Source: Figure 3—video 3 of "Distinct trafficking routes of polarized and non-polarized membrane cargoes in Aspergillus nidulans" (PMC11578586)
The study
The authors switch on newly made, fluorescently tagged plasma membrane proteins in the filamentous fungus Aspergillus nidulans and follow them through the cell, comparing them with markers of secretory compartments.

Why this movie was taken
It is one of a set pairing a cargo with a Golgi marker. Young living hyphae express GFP-SynA (green), an R-SNARE cargo, from a promoter that is off in glucose and on in fructose; it had been switched on for 3 h. mCherry-SedV (shown magenta; colours inferred from the tags) marks the ERGIC/early Golgi. No mutation or drug treatment is mentioned. Single merged panel; each frame is a maximal intensity projection of a deconvolved spinning-disc confocal z-stack. The printed clock runs from 0 to 5 min 54 s (caption: 5 min), with about 40 distinct images, so roughly 9 s apart. Scale bar 5 µm.

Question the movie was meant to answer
Where is newly made SynA over time, and how does its position relate to that of the SedV marker?

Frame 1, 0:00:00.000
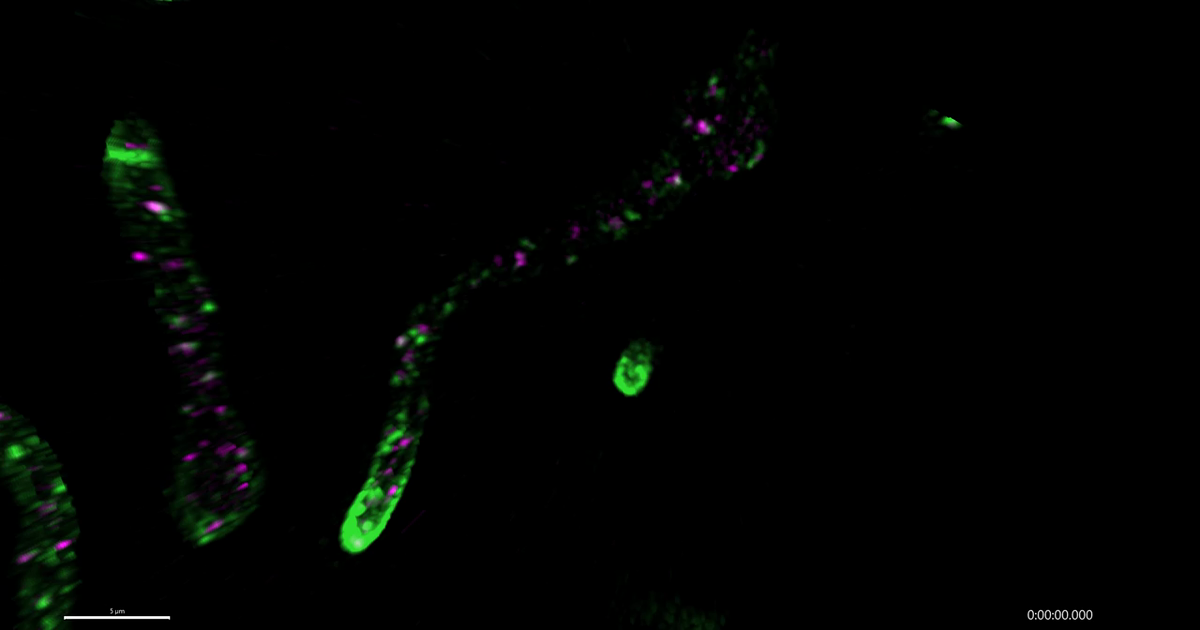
These are young hyphae of Aspergillus nidulans, tubes that grow by adding membrane and wall at one end. SynA, an R-SNARE that helps secretory vesicles fuse with the plasma membrane, is made at the ER. It is known from other work to concentrate near growing tips, at the Spitzenkörper and on the membrane ahead of a ring of endocytic sites (PMC3281053), because exocytosis at the apex is balanced by endocytosis just behind it and recycling through late Golgi compartments. SedV, a syntaxin, marks the ERGIC/early Golgi; fungal Golgi cisternae are scattered rather than stacked, so each appears as a separate punctum. The movie asks how much SynA sits in these compartments en route.

After 3 h of expression, SynA has already reached the surface: in the central germling it lines the apex and fades rearward, the polarity expected of a growing tip. The left hypha has a SynA-rich transverse band about 2 µm from its rounded end, possibly a septum, or tip membrane seen obliquely. SynA also fills many cytoplasmic puncta, which could be ER exit sites, Golgi, carriers or endosomes. SedV puncta are spread from the swollen, probably conidial, ends toward the tip, but do not form the apical cap. One spot with SedV-channel signal does sit inside the densest SynA, about 0.4 µm from the apex: an early Golgi element there, or bleed-through from very concentrated SynA. Elsewhere most SedV lies apart from or beside SynA; a few coincide, consistent with cargo passing through, although the projection can superimpose structures at different depths.

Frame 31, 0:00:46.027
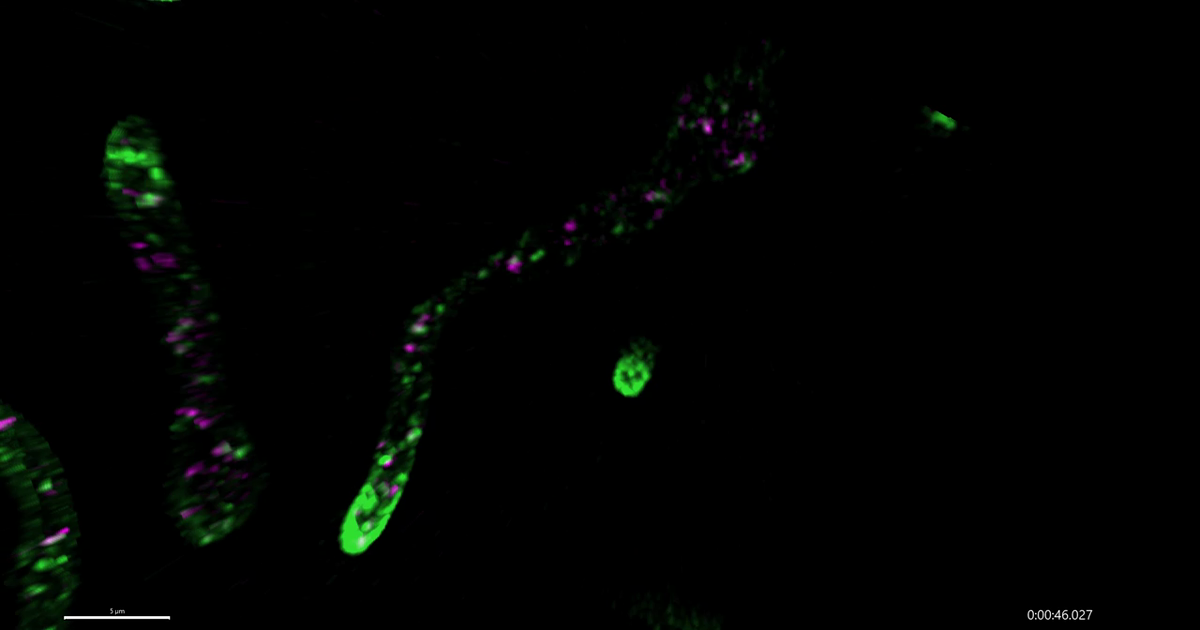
SynA's surface pool holds its shape while the compartments behind it keep rearranging. The apical cap of the central germling keeps its outline and rearward fade for 46 s, though its brightest part is at the display limit, so small changes in amount there would not show. The SedV-channel spot inside the densest apical SynA also persists, brightest around 0:18. If the tip is cycling SynA, as expected, delivery and retrieval are probably near balance. The tip does not advance measurably, which is unsurprising over so short a time. The left hypha's SynA band also stays put, supporting a fixed membrane structure over a passing membrane cluster.

Inside, some SedV cisternae linger in the same neighbourhood, including a pair in the left hypha, while many SynA puncta cannot be matched between time points 9 s apart, so individual carriers cannot be followed. Just behind the band, a SedV-rich structure touching SynA loses about four-fifths of its SedV signal while SynA remains. That would fit an early Golgi cisterna maturing with its cargo, but separation or a focal shift of two neighbours could look the same. Elsewhere overlap stays partial.

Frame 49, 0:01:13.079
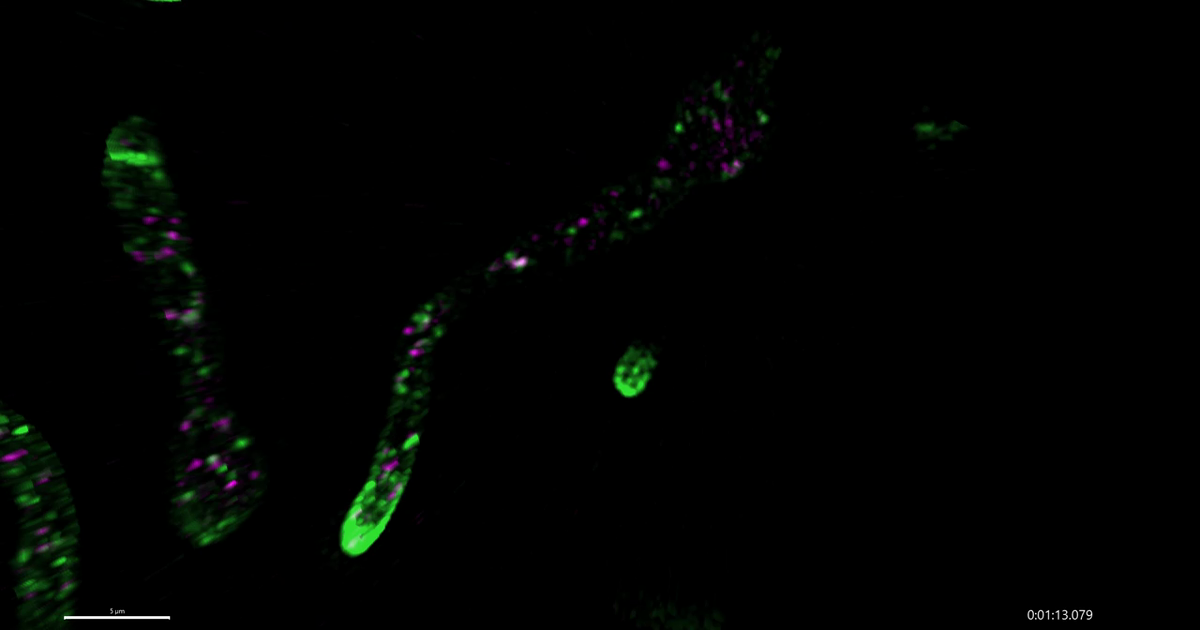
The early Golgi keeps some long-lived members while SynA moves through or past them. In the neck of the central germling, between the swollen end and the bend, a SedV cisterna stays in place through 27 s with some SynA overlap, and by 1:13 the two signals coincide strongly. Cargo entering this compartment would explain that, though a SynA structure lying above or below it would project the same way. In the middle of the left hypha, SynA and SedV instead sit side by side, as neighbouring compartments might.

Just behind the apical cap, a SynA structure persists against the flank and ends with little SedV. It is probably a later compartment, such as late Golgi or an endosome, but no marker here settles that. The mixed structure behind the left hypha's band is no longer distinct, so its SynA did not remain there and the maturation reading stays unproven. The band itself keeps its place and nearly its thickness, about 0.6–0.7 µm, as a fixed membrane structure such as a septum would. The apical cap persists without measurable advance.

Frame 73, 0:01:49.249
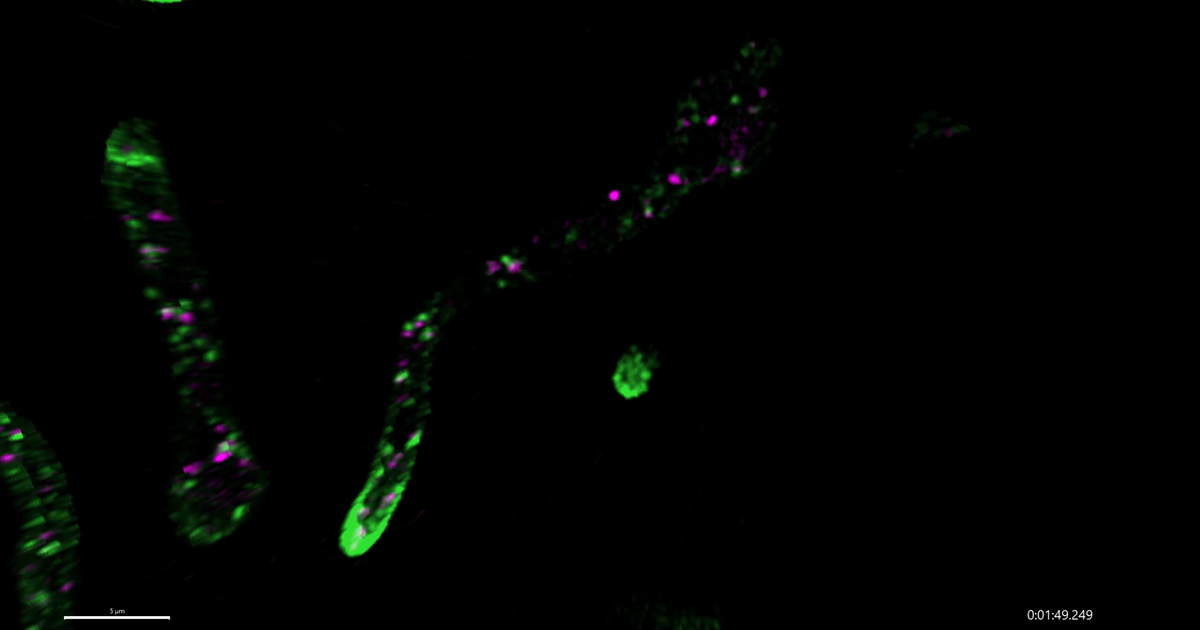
SynA and SedV occupy the same spots only briefly, as expected if the early Golgi is a short stop for this cargo. In the neck of the central germling, the two signals stay coincident until about 1:31, then resolve by 1:49 into SynA puncta flanked by SedV structures. SynA could have left the cisterna in carriers, but neighbouring compartments drifting out of superposition would look the same, so the earlier overlap does not prove cargo entry.

Individual cisternae also differ. In the middle of the left hypha, a SedV pair persists from 1:22; one member gains SynA overlap by 1:40 while its partner remains SynA-poor, perhaps because they receive cargo at different times. Nearer the central germling's swollen end, a bright SedV punctum holds position from 1:40 to 1:49 with almost no SynA.

The apical cap and septum-like band persist without measurable tip advance, so SynA's surface distribution remains much steadier than its internal compartments.

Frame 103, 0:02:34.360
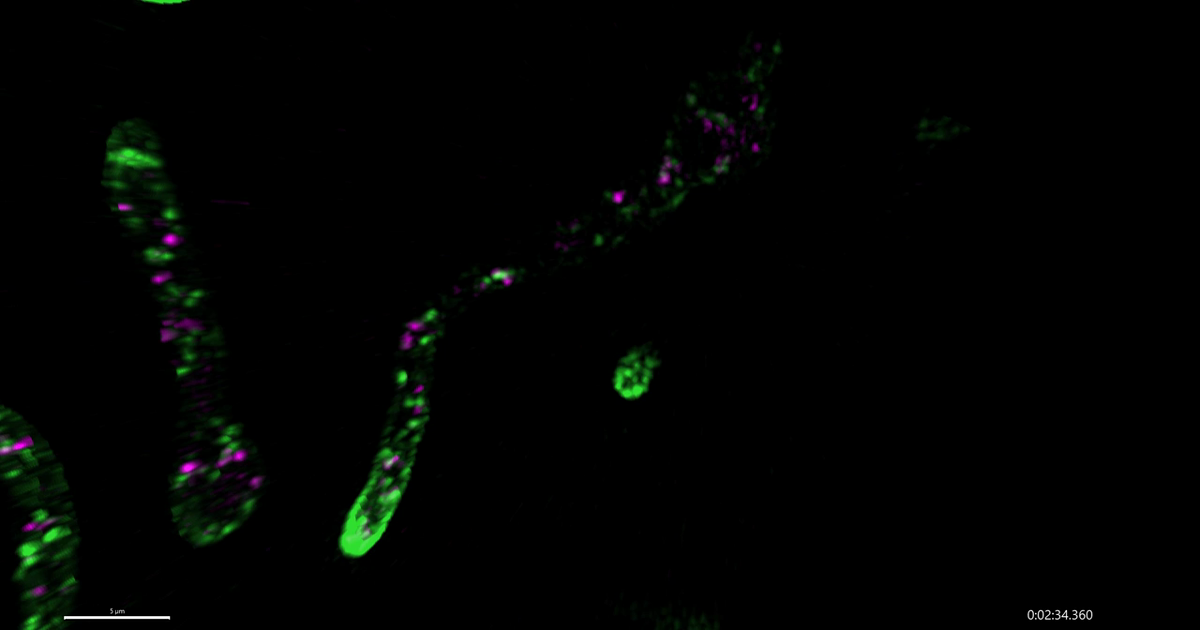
SynA's overlap with the early Golgi comes and goes within tens of seconds, while several SedV compartments hold their places much longer. In the middle of the left hypha, the SynA overlap shifts from one member of the SedV pair to the other by 1:58 and is mostly gone from both by 2:07. SedV remains there through 2:34, though dimmer and more spread out. The earlier contrast between a cargo-bearing and a cargo-poor member was therefore short-lived. Brief cargo passage could produce this, but so could SynA carriers moving above or below the cisternae.

Near the central germling's swollen end, the bright SedV punctum stays in the same neighbourhood and SynA-poor. An early Golgi element can thus persist about 54 s without visible cargo build-up, perhaps because SynA leaves quickly. In the neck, SynA and SedV remain clustered, with partial overlap recurring, suggesting neighbouring compartments rather than a single departure at 1:49.

The apical cap keeps its outline, but the SedV-channel spot inside its densest SynA withdraws: by 2:34 little remains within 0.9 µm of the apex. Either an early Golgi element has moved back or a dense apical SynA cluster has loosened. The septum-like band keeps its place but is about a sixth dimmer than in the first minute, although SynA in the hypha behind it has not faded.

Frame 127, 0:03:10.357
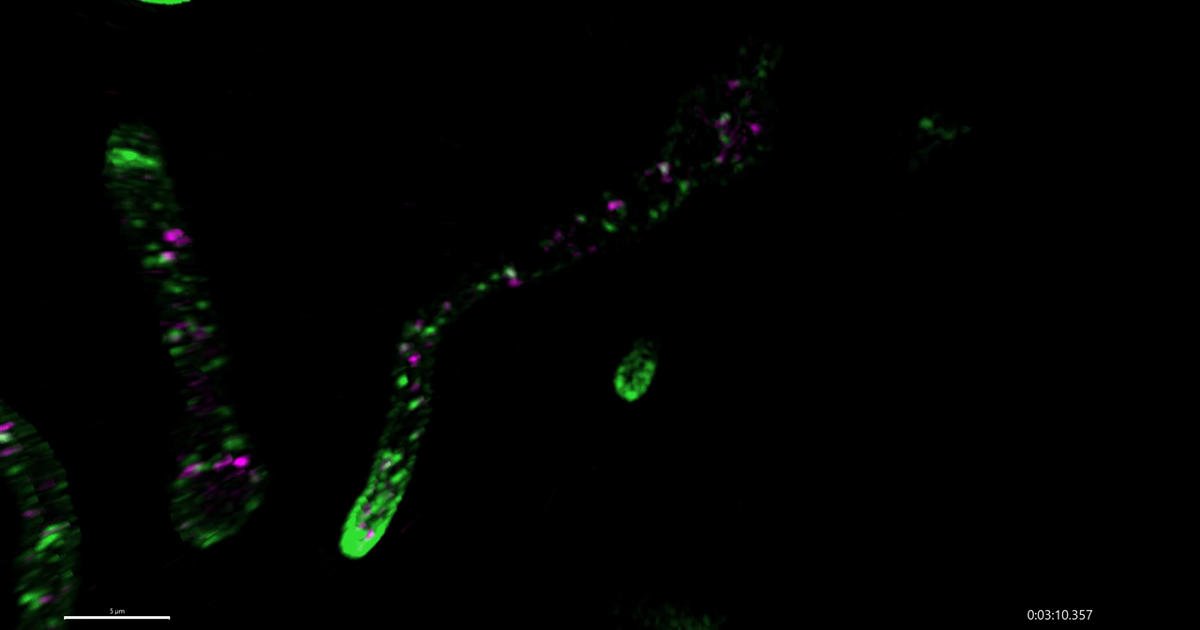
SedV compartments meet SynA in different ways here, and two in the left hypha change in a consistent direction over several time points. In its upper half, a SedV cisterna shifts toward a SynA patch, sits against it by 2:43 and partly coincides with it by 3:10. Contact with an ER-derived carrier could do this, but so could two neighbours converging only in projection. At the flank of the swollen end, a SedV punctum instead loses SedV signal from 2:52 onward while SynA becomes relatively more prominent. That order is what maturation toward late Golgi would give, though without a late Golgi marker, loss of focus remains possible.

By contrast, a bright SedV element at the entrance to that swollen end stays SynA-poor throughout, so early Golgi identity does not require a visible cargo load. In the central germling's neck, overlap persists through 3:01, then SynA and SedV lie largely side by side. At the central germling's apex, SedV-channel signal is essentially gone from the first 0.9 µm by 3:01, while bright SedV elements sit 1–3 µm back. The early Golgi and the surface pool are therefore now clearly separate at the tip. The apical cap's outline and the septum-like band hold their places.

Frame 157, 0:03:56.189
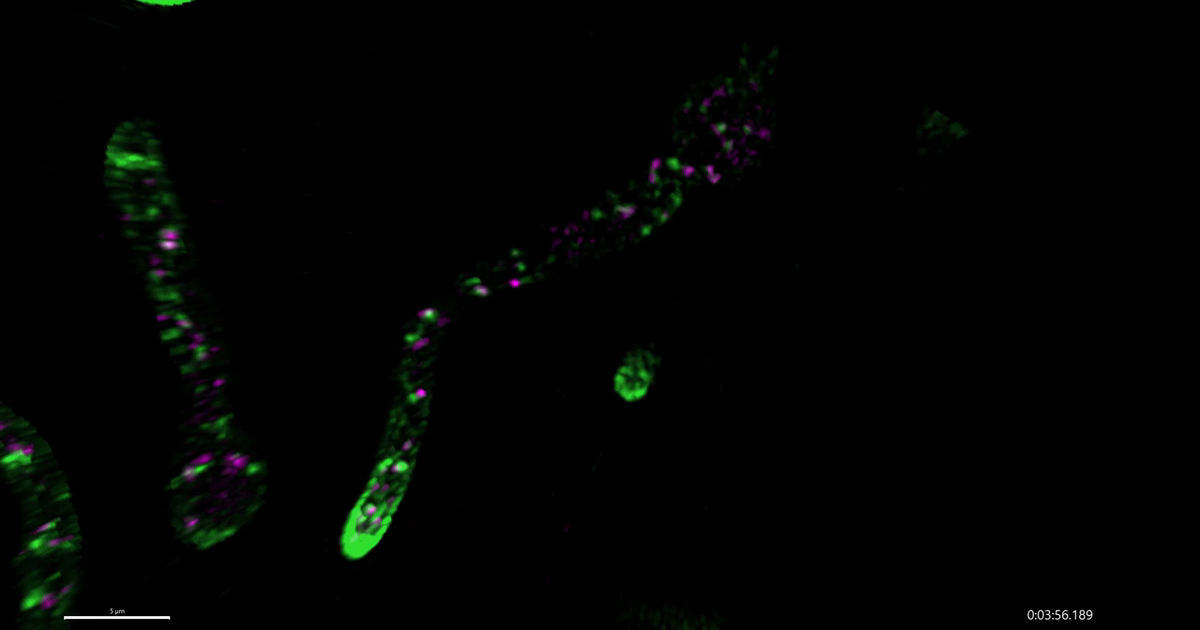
SynA and SedV overlap for longer in one place than in most earlier encounters. In the upper half of the left hypha, the SedV pair holds its place, regains SynA overlap by 3:37 and keeps it through 3:56. That would fit cargo dwelling in early Golgi cisternae, although a SynA compartment lodged above or below them could project the same way.

Near the central germling's swollen end, the SedV element that had stayed SynA-poor since 1:40 now begins to carry SynA: the cargo signal over it roughly doubles or more from 3:28, while its surroundings stay dim. An early Golgi element starting to receive cargo would do this, although its shape changes and it dims at 3:56, so a neighbour merging with it is possible.

At one flank of the left hypha's swollen end, the structure that was losing SedV becomes a SynA punctum with little SedV from 3:37 onward. Its SynA stays bright, so simple loss of focus is less likely and maturation or separation more so. On the opposite flank, a mixed cluster turns SynA-rich by 3:37, then SedV-rich again by 3:46. One-way maturation would not give that reversal; neighbouring compartments shifting past each other probably would.

In the central germling's neck, nearer the bend, a SedV cisterna persists, now SynA-poor. The apical cap and septum-like band keep their places.

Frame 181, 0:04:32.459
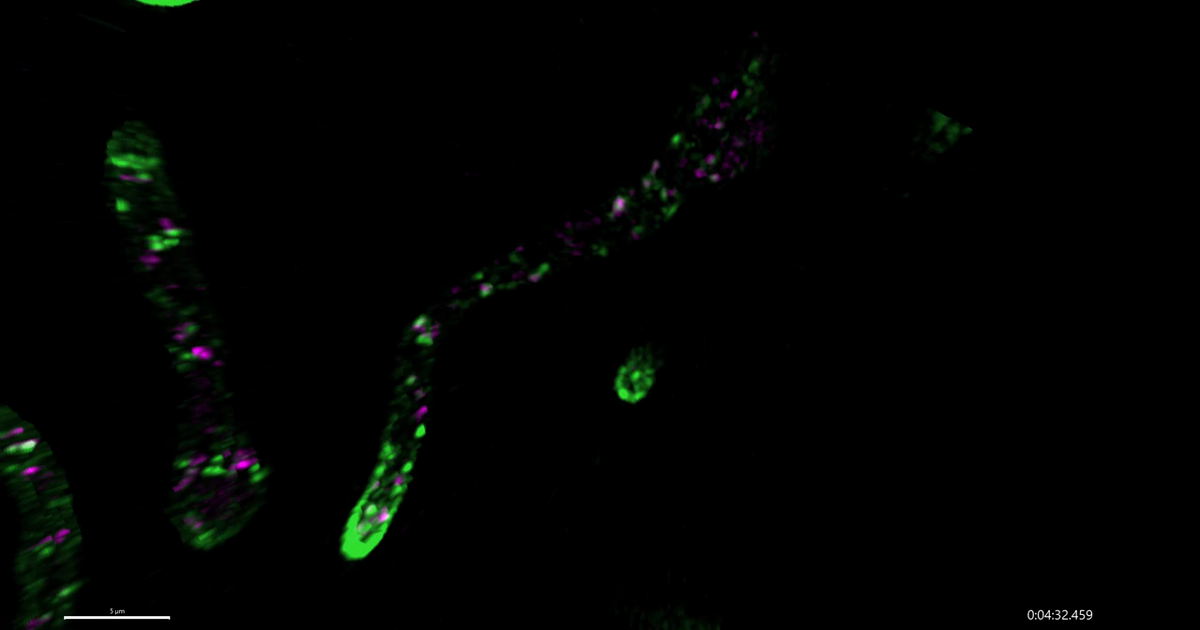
Two SedV compartments in the left hypha behave differently toward SynA. In the upper half, the long-lived overlapping pair gives way to a SynA-rich cluster: one member is SynA-dominated with fading SedV by 4:05, and by 4:14 bright SynA sits between SedV elements, an arrangement that lasts to 4:32. Early Golgi cisternae maturing and losing SedV while keeping cargo would give this order, but the flanking SedV also allows simple separation of neighbours. Further toward the swollen end, a SedV cisterna overlaps SynA at 4:14, holds it at one edge at 4:23, and is SedV-dominated again by 4:32, as if cargo touched or passed it without changing its identity.

The clearest build-up is near the central germling's swollen end. The formerly SynA-poor SedV element keeps gaining SynA, nearly threefold from 3:56 to 4:32, while SedV stays strong and the cytoplasm around it does not brighten. A cargo-loading early Golgi element would behave this way; two compartments settling on one another remains possible. Farther tipward, a SynA punctum persists at the flank from 4:14 with little SedV, probably a post-early-Golgi compartment. The apical cap keeps its outline, although the area of densest SynA is about a fifth smaller than at the start. The septum-like band stays in place.

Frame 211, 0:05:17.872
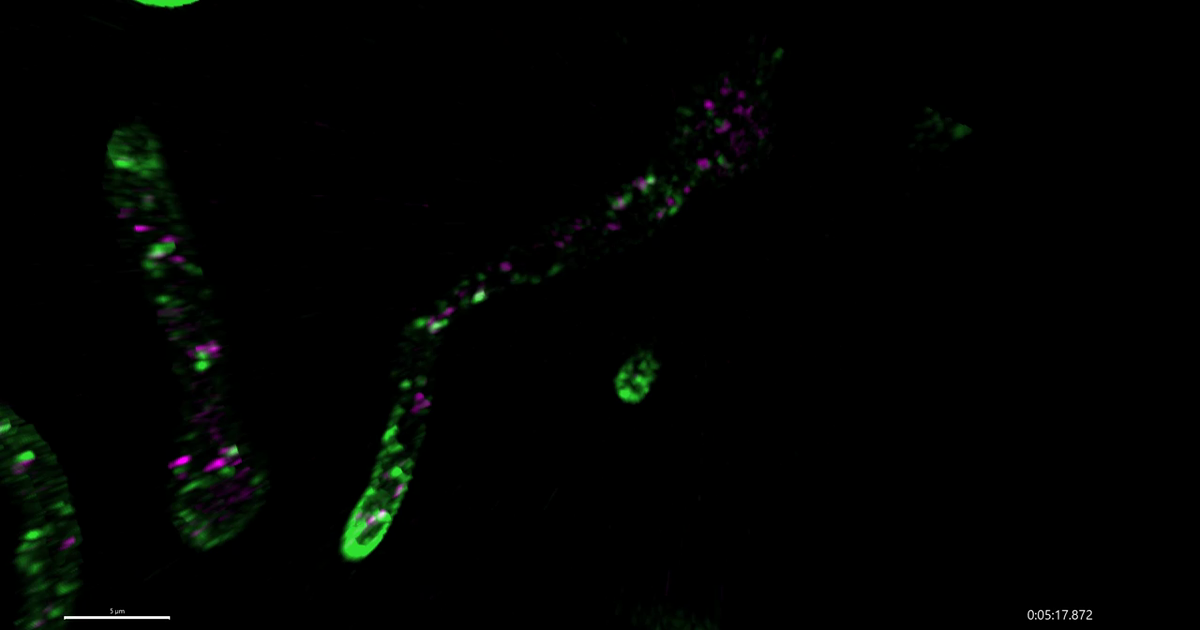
One early Golgi site now completes the order expected of a cisterna that loads cargo and then matures. Near the central germling's swollen end, the element that was SedV-only until about 3:10 reaches its highest SynA at 4:50, while SedV declines steadily. By 5:08 to 5:17 SedV is about half its 4:32 level, and SynA, though dimming too, is the stronger signal. The whole sequence takes over three minutes, whereas the early Golgi tether Uso1 is known to stay about 60 s on its puncta (PMC10275640). This may therefore be a site holding several cisternae in turn, or superposed neighbours, rather than one cisterna.

Just behind the apical cap, a SedV element also overlaps SynA throughout, although dense SynA there makes superposition likely. Between it and the cap, a SynA-poor pocket opens at 5:08 to 5:17, leaving the densest SynA closer to the surface.

The left hypha's swollen end shows opposite changes. At its entrance, one spot passes from SedV-rich at 4:59, through mixed, to SynA-rich by 5:17, fitting maturation. At the flank, a mixed structure becomes SedV-dominated, which cargo departure or separating neighbours could explain.

Mid-hypha, SedV persists beside SynA from 4:41 without full merging. SynA lies on the septum-like band's side until 5:08 and on the opposite side at 5:17, suggesting proximity without visible loading. The band stays put, though patchier.

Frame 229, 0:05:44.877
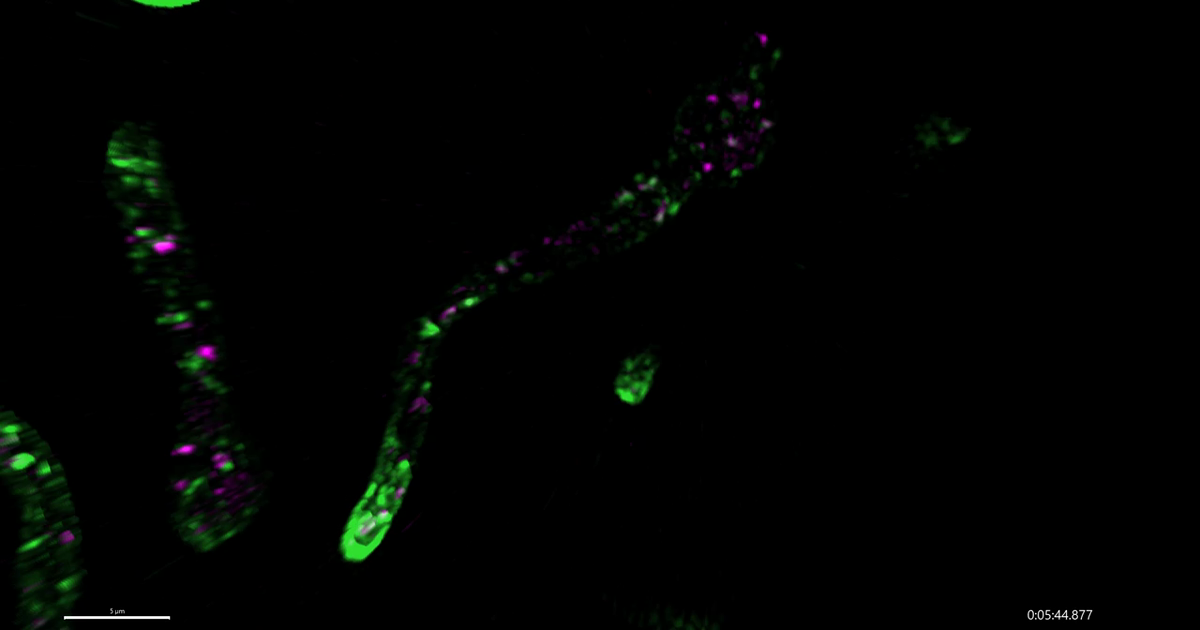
SynA and SedV change in opposite orders at neighbouring sites, so one-way cisternal maturation cannot explain every encounter. In the upper half of the left hypha, a SynA patch flanked by SedV becomes mixed by 5:35 and SedV-dominated by 5:44. Cargo may have left an early Golgi element, or a SedV compartment may have moved past SynA. In the partly visible hypha beside it, SynA next to SedV overlaps it by 5:26, then stays bright as SedV fades by 5:44, the order maturation would give, although neighbours separating remains possible.

Mid-hypha, the persistent SedV compartment keeps its place while SynA sits against it until 5:35, then breaks into dimmer fragments, supporting proximity without visible loading. At the swollen end's entrance, the SynA-rich spot from 5:17 is gone by 5:26, weakening its maturation reading, while the flank's SedV punctum stays SynA-poor.

The apical cap keeps its outline. The septum-like band is again a sharp line, so its patchiness was not lasting, but it remains about a fifth dimmer than at the start.

